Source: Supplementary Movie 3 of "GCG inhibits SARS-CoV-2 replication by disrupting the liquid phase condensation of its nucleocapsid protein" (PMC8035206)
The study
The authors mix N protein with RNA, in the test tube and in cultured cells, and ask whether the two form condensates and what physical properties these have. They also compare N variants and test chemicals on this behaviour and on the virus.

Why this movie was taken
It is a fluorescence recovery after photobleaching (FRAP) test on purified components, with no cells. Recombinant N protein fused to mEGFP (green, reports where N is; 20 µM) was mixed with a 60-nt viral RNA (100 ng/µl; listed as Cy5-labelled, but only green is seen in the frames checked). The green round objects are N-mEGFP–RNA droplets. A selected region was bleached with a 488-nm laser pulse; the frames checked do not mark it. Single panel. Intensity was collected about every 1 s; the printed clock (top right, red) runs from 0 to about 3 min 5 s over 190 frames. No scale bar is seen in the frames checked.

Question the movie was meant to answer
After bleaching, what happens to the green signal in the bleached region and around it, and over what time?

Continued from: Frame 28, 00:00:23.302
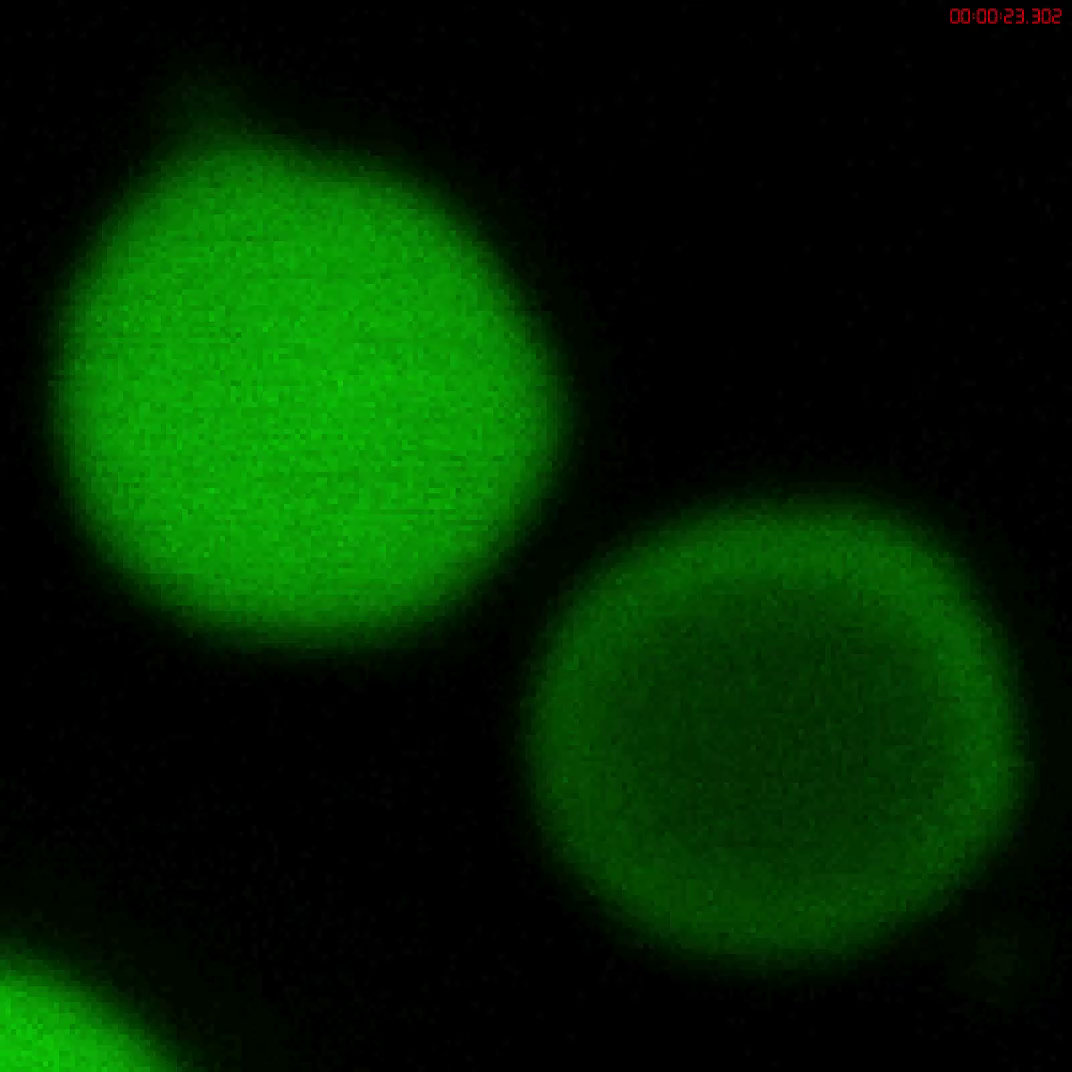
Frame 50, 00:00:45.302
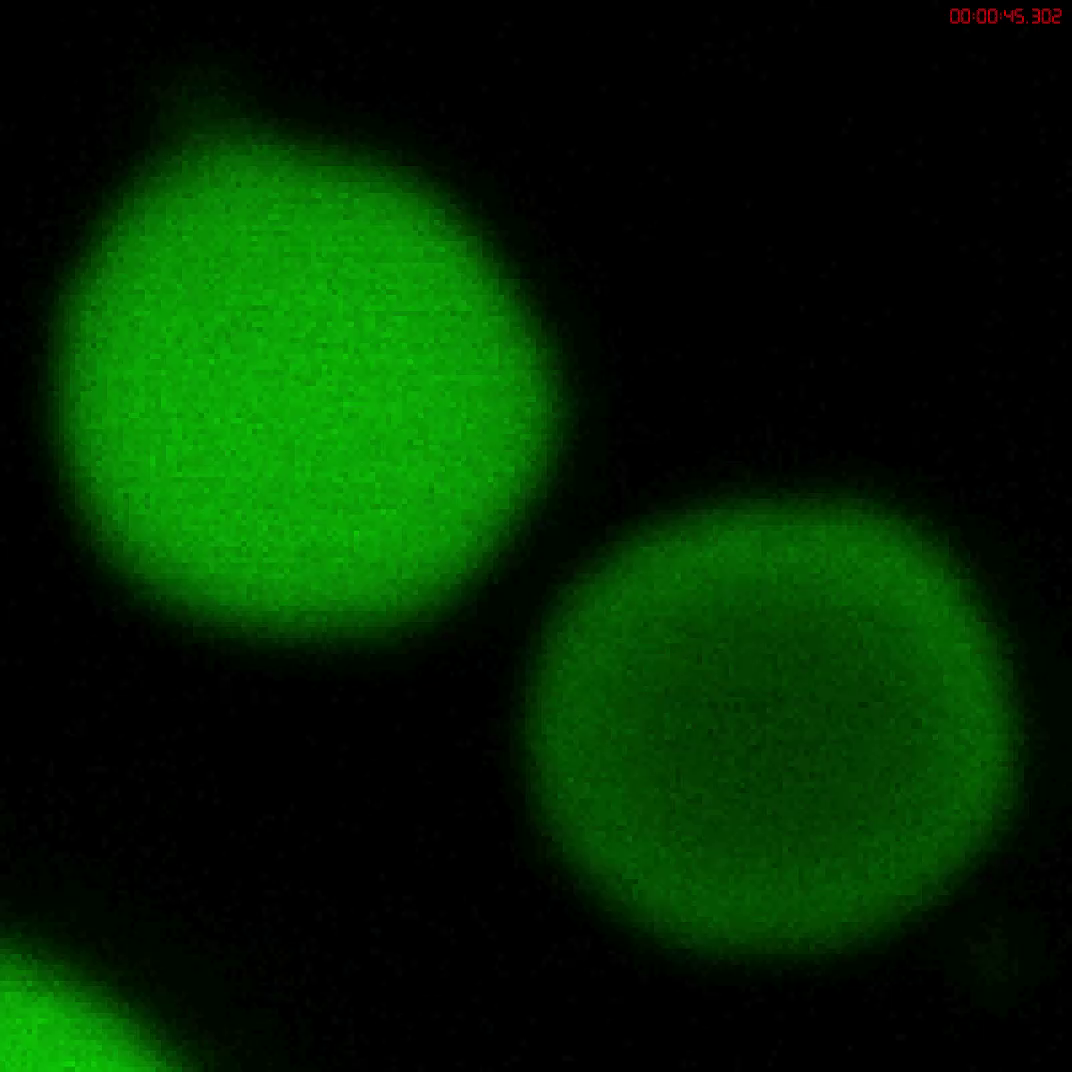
Bright N is now working deep into the bleached droplet, so the darkened interior is not sealed off by a permanent N–RNA network. Over these 22 seconds the centre brightens by about a quarter, the dark core shrinks, and the once-sharp inner border becomes a gradual slope from margin to middle. Slow diffusion would do this, because travel time rises steeply with distance, though bright N from above or below may also feed the centre.

The margin gains too, by about a tenth, and now stands at roughly two-thirds to three-quarters of the neighbour's margin. If N swapped freely with a plentiful bright supply outside, it should have matched by now. Entry is therefore probably limited too, perhaps because the solution holds so little N, while bright N that does enter keeps spreading inward.

The neighbour keeps its angular outline and bump after 45 seconds. Slow reshaping of a viscous dense phase could explain this, but in the paper's fusion movie two N–RNA droplets merged and smoothed to an oval in about 40 seconds. Sticking to the glass, a droplet out of focus or ageing of the dense phase are therefore at least as likely.

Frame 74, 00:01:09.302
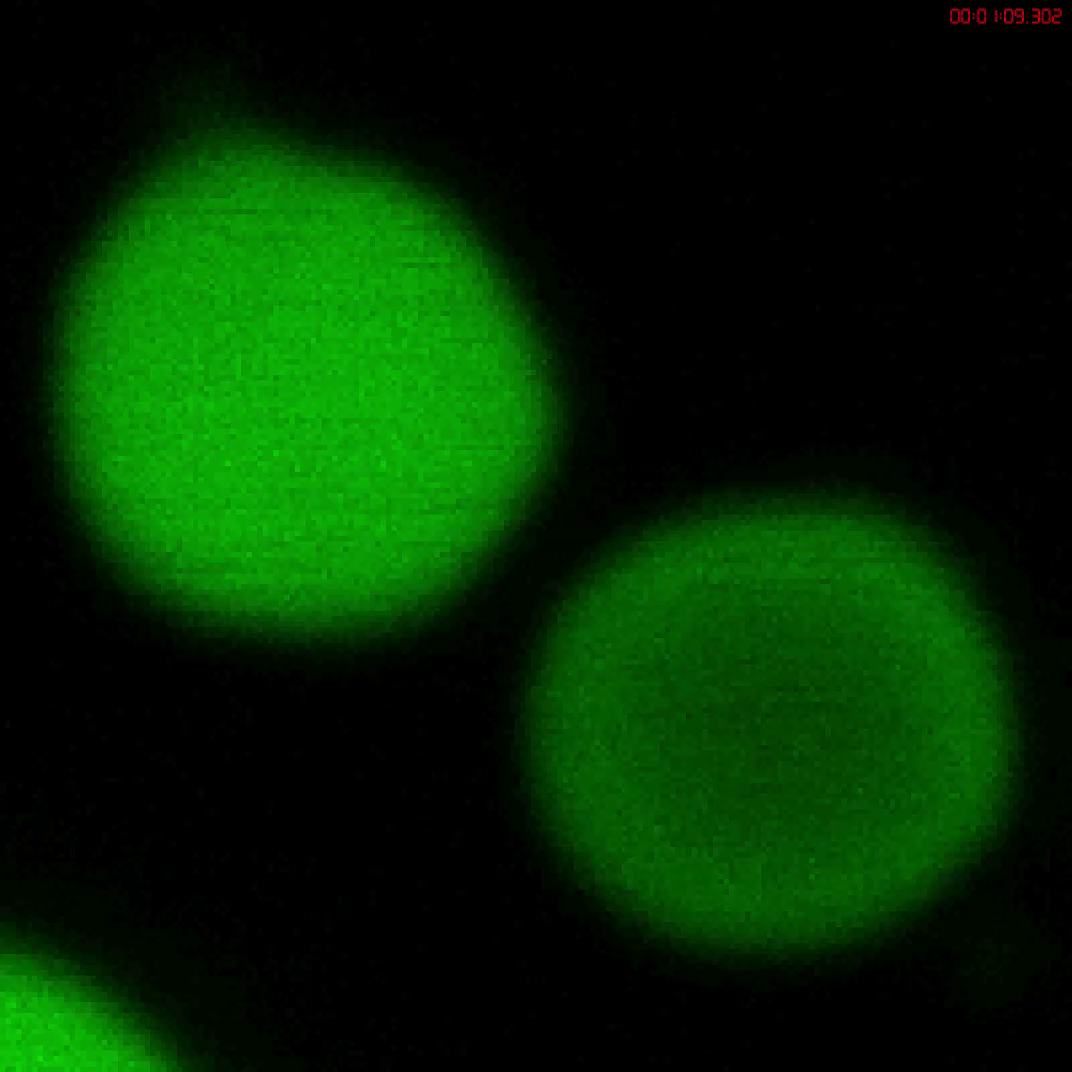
Bright N is still working its way into the middle of the bleached droplet, only a little more slowly than before. Over these 24 seconds the centre brightens by somewhat under a fifth, the dark core contracts, and the slope from margin to middle flattens. The change is gradual, with no sudden influx, as expected when many N molecules each move by repeatedly letting go of and rebinding their partners.

The margin keeps gaining while the centre rises, by a few per cent at the edge and about a tenth a little deeper. New bright N therefore more than replaces what the margin passes inward, whether it comes from solution or from above or below this plane.

The whole droplet remains well dimmer than its neighbour, but because its centre is still rising, the gap cannot yet be read as permanently trapped N. A limited supply of bright N would also leave it dim. The neighbour's steady signal argues that routine imaging is not bleaching much of the recovery away.

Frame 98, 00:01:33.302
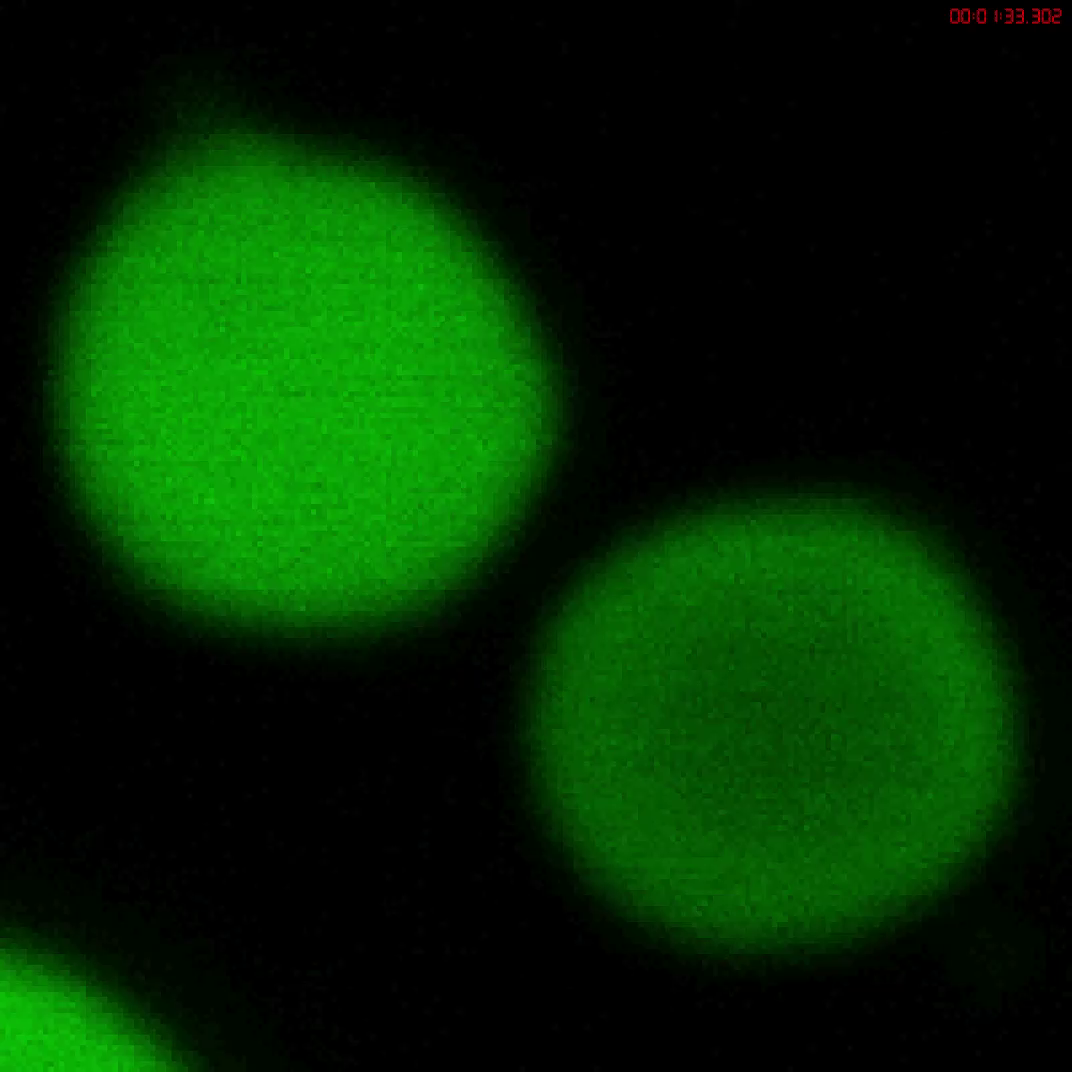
Bright N is still spreading toward the middle of the bleached droplet, but each interval now adds less. Over these 24 seconds the centre gains about a tenth and the dark core becomes smaller and fainter, while the margin stays nearly level. Diffusion down a flattening gradient would slow in this way, because the difference in bright N between margin and centre is running down.

The margin facing the bright neighbour is still a little brighter than the opposite side, but it was also better spared by the laser, and in this interval the opposite side gains more. Nothing therefore points to N passing directly from one droplet to the other, and a dark gap still separates them in this plane. Any N arriving from outside more likely comes from the shared dilute solution, whose low N content could keep the supply slow. In simulations of other condensates, close neighbours can feed that solution when partitioning is strong (PMC8580480), so the neighbour may still contribute indirectly.

The centre remains the darkest part, so internal mixing is incomplete after about 90 seconds. The slowing fits limited supply, but a fraction of N held in longer-lived RNA contacts is also possible.

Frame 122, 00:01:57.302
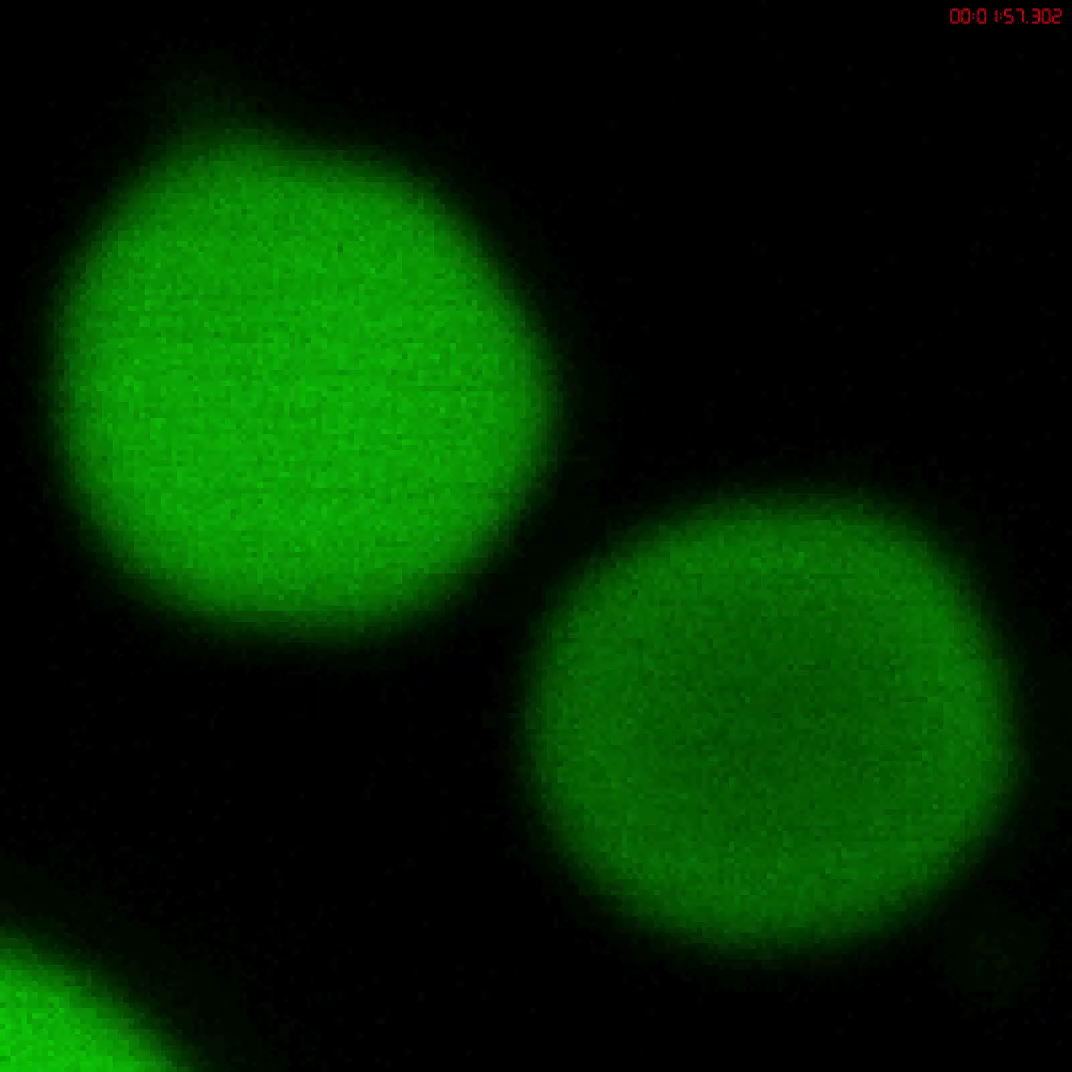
Bright N is still mixing toward the middle of the bleached droplet, but more slowly, with the centre gaining about 7% over these 24 seconds. The dark core fades a little and blends further into its surroundings, while the outer margin shows almost no gain. The slope from margin to middle is gentler than before, so less bright N flows inward, but it is not small: compared with the same depths in the neighbour, the margin holds about three-quarters of the signal and the centre only half.

Two deficits are now separating. The difference between margin and centre is slowly closing, which shows that N can move through the dense phase. The gap between the droplet's margin and its neighbour's has barely narrowed, which probably reflects slow supply of bright N from outside this plane. N held in long-lived RNA contacts could add to both, but the dimness cannot show how much is held, because even fully mobile N would stay dim if most of it in the droplet were bleached.

Neither droplet clearly changes size or rounds up, so N is rearranging inside without visible reshaping of the condensate.

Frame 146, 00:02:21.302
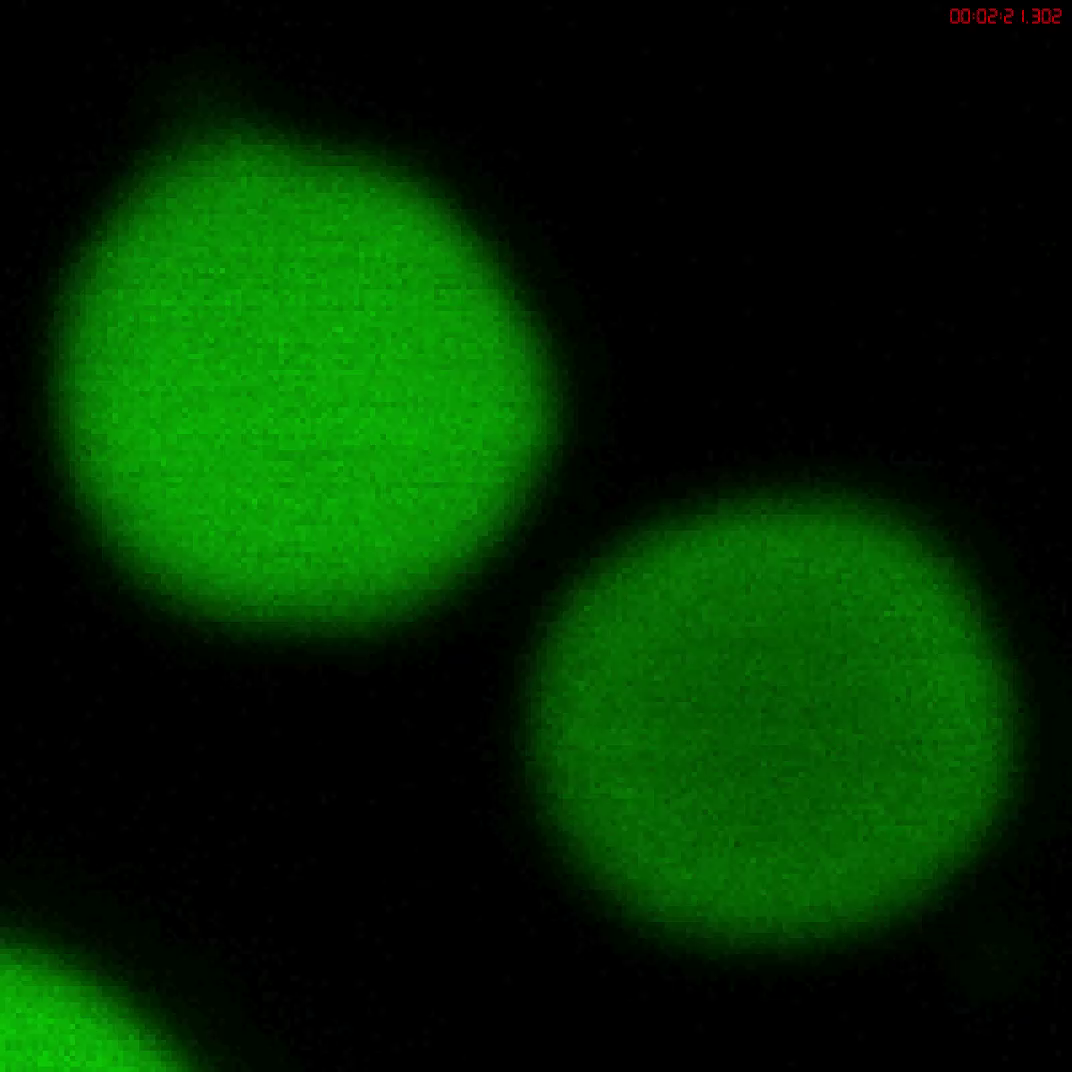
Bright N is still evening out inside the bleached droplet, about as slowly as in the previous interval. The centre gains some 8% over these 24 seconds and the dark core fades further, while the margin rises only by a per cent or two.

The core fades in place, near the droplet's middle, without visibly drifting, stretching or breaking into streaks. That argues for individual N molecules diffusing past one another as they let go of and rebind RNA and other N, rather than flow stirring the dense phase.

A clear internal gradient remains: the centre holds just over half of the neighbour's signal at the same depth, and the margin nearly four-fifths. If entry across the surface were the only slow step, N inside would have evened out by now, so slow travel through the dense phase must matter as well. If all dark N were locked in place where it was bleached, the core should not have kept brightening. A less mobile fraction of N cannot be ruled out.

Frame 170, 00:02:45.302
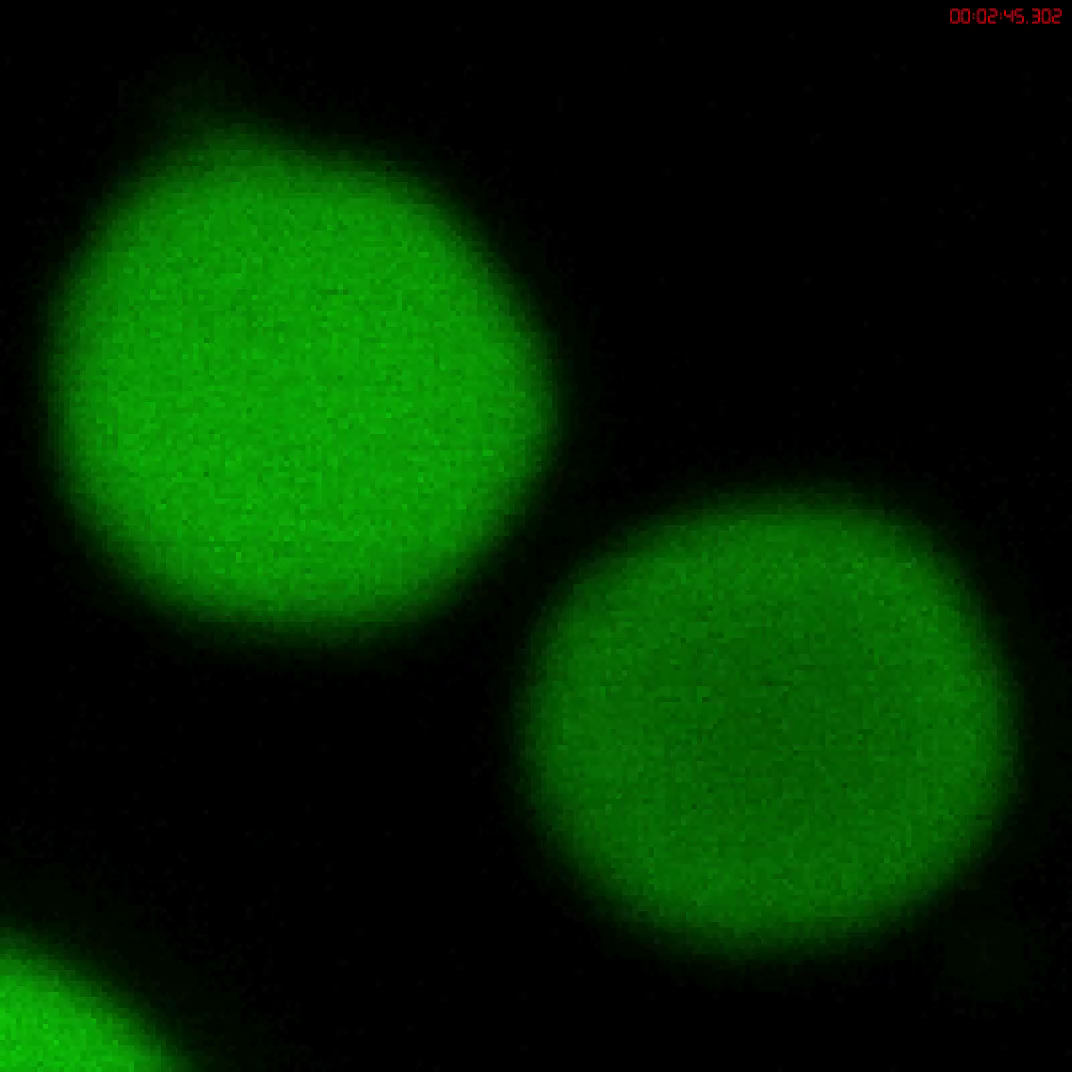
Net movement of bright N into the bleached droplet has slowed sharply, but it has not stopped. Over these 24 seconds the centre gains only about 2%, at roughly a third of the rate of the previous interval, and the margin is level. The gain is small beside the grain of single frames but steady across the interval, so bright and dark N are still trading places.

The unbleached neighbour loses about 2% over the same time, perhaps through slow bleaching by the imaging light or a small focus change, so the true recovery is probably a little larger than it looks.

A broad dim core is still plain. Slow travel through the dense phase therefore still matters, and some N at the centre may be held in longer-lived RNA contacts. A very slow approach to evenness and a small held fraction would look alike here.

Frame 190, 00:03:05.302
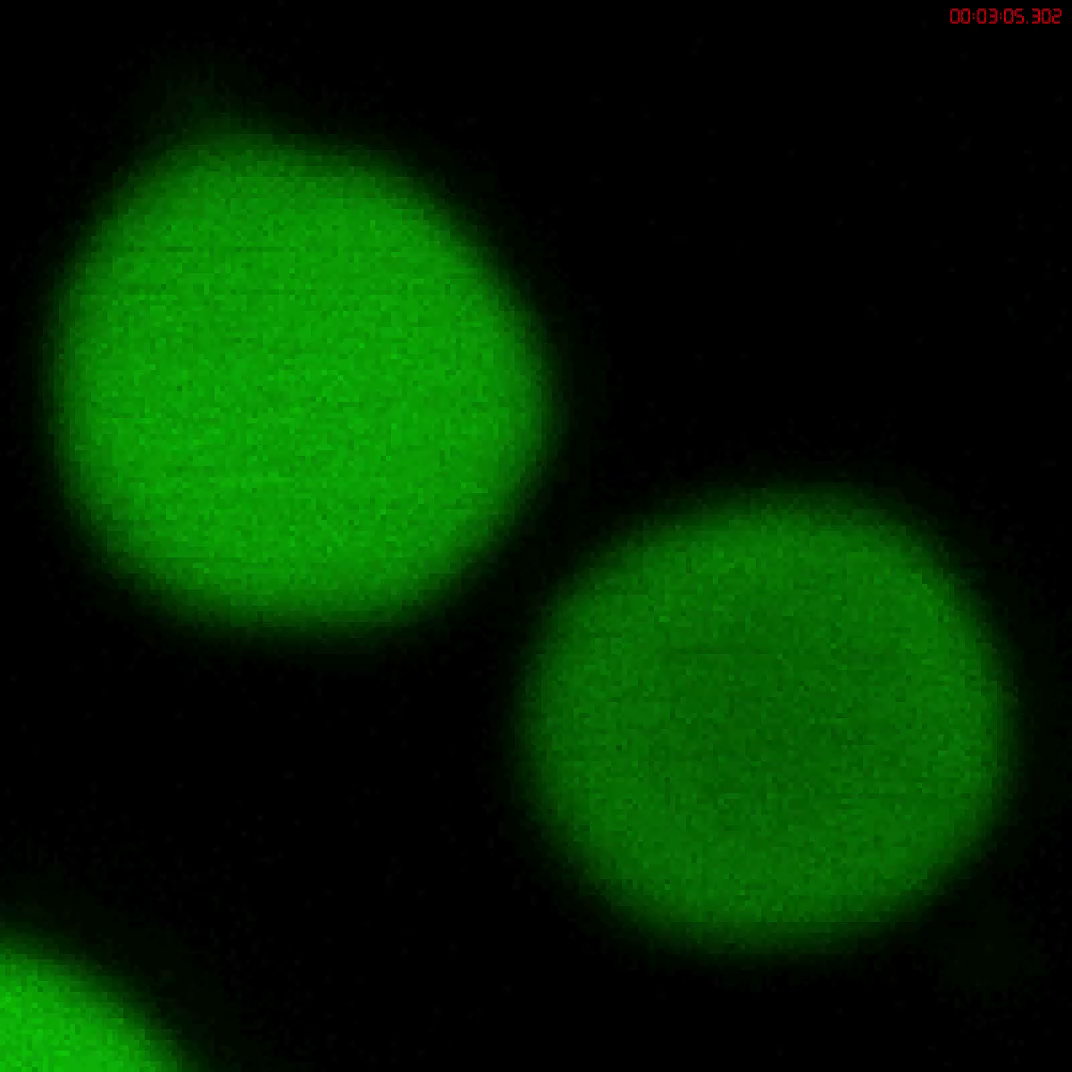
Bright N is still creeping into the core of the bleached droplet, which gains 2 to 3% over these last 20 seconds while the margin and neighbour change very little. A dip remains in the middle: against the same depths in the neighbour, the centre stands at about 60% and the margin at about 80%, so bright and darkened N have not fully mixed after three minutes.

Across the movie, N darkened in about a second, part of the signal came back everywhere at once in the next second, and then bright N returned mainly from the margin inward, fastest in the first minute and ever more slowly after. The dense phase therefore behaves as a viscous material whose N can move, probably by breaking and remaking contacts with RNA and other N. Recovery stays partial, with the whole droplet dimmer than its neighbour. Because nearly all of this section was bleached, that gap mixes scarce bright N with any N held in lasting contacts, and cannot be read as an immobile fraction. RNA mobility is untested, since only N is visible.

